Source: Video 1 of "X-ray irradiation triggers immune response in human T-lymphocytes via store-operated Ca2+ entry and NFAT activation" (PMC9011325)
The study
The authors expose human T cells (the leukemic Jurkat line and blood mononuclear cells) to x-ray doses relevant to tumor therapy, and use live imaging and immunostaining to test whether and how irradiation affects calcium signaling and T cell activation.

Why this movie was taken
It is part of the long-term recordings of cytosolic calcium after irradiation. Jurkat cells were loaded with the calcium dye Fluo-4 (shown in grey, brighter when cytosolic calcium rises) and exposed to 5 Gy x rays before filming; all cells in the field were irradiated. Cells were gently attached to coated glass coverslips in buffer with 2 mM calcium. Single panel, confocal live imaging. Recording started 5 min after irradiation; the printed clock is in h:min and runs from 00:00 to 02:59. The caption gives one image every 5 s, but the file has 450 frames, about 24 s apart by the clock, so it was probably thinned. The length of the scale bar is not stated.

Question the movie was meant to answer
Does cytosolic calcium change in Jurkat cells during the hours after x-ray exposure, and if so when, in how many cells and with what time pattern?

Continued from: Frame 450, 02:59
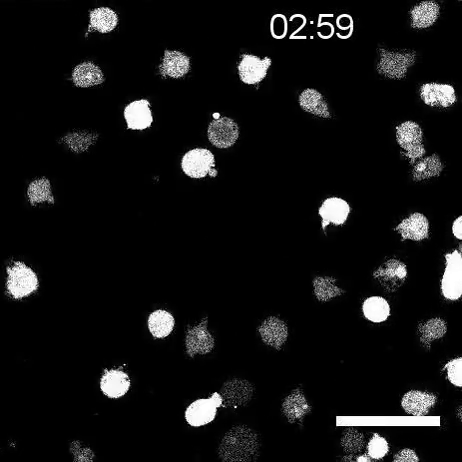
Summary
Resting Jurkat cells keep cytosolic calcium low by pumping it out or back into the endoplasmic reticulum. At 00:00, five minutes after 5 Gy, most cells were dim, and two of the three brightest recovered within one and six minutes, so they had been in real calcium elevations. From then on cells fired on their own schedules, and ever more of them joined in. Many rises lasted a minute or less, the fastest clearing within one 24-second interval, while other cells held plateaus of several minutes. Repeats came most often every two to nine minutes without a stable rhythm. The persistently bright cell also fluctuated, dipping from a high floor at 00:10, 02:27 and 02:30. Neighbors in contact were not recruited, and apparent pairs drifted apart; in the later part, shared onsets were no more frequent than when the cells' records were shifted against each other. Store release through IP3 receptors, prolonged by Orai1 entry and ended by pumping, probably explains this, but the movie tests none of these proteins. Firing continued at 02:59.

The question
Largely yes for the time course, not for the cause. Of 29 cells that could be traced individually, 13 had spiked by 00:30, 16 by 01:00, 19 by 01:30, 24 by 02:00 and all 29 by 02:30. Calcium rises in successive half hours numbered about 27, 49, 64, 79, 89 and 108, a fourfold increase; looser spike criteria gave the same trend. Activity therefore builds over hours rather than peaking right after exposure. The exceptions include one resting cell left of center and the large upper-right cell, neither of which spiked. This movie has no unirradiated or pre-irradiation recording, so x rays cannot be separated from spontaneous activity or time on the coverslip. Earlier work supports radiation: one hour after 1.25 Gy, 67% of Jurkat cells oscillated against 7% of sham-treated cells, after a delay of about 30 minutes, and coated coverslips were used to prevent settling-induced oscillations (PMC5936756). In a T cell line, one calcium elevation was not enough to drive NFAT but a second was (PMC9942117), so repeated spikes could matter for activation.

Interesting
1. The large upper-right cell was a smooth sphere until about 01:00, blebbed and furrowed by 01:08, and formed two bodies with a narrow waist by 01:30. The waist closed by 02:17, leaving one oblong outline. A division whose cytokinesis failed is the likeliest reading, though two daughters pressed together would look alike. Confidence is moderate for division, low for failure. A nuclear dye and membrane label, with irradiated and control cells, would decide.

2. A protrusion on a resting cell left of center became intensely bright from 02:18 and stayed so to 02:59 while the body stayed low. It grew from a fainter cap already present. A nearly sealed bleb or attached vesicle that cannot clear calcium is plausible. The contrast is certain, its cause moderately so. Photobleaching the protrusion would test for cytoplasmic exchange, and annexin V for exposed phosphatidylserine.

3. Two large, very dim lower-center cells looked unresponsive, yet each flashed across its whole body just once, at 02:20 and 02:44, and was dark again within a minute. They are therefore intact enough to hold dye and clear calcium, and sparse sampling would have scored them as nonresponders. That they fired is certain; why so rarely is open. Faster imaging with a ratiometric dye would show whether they hide more spikes.

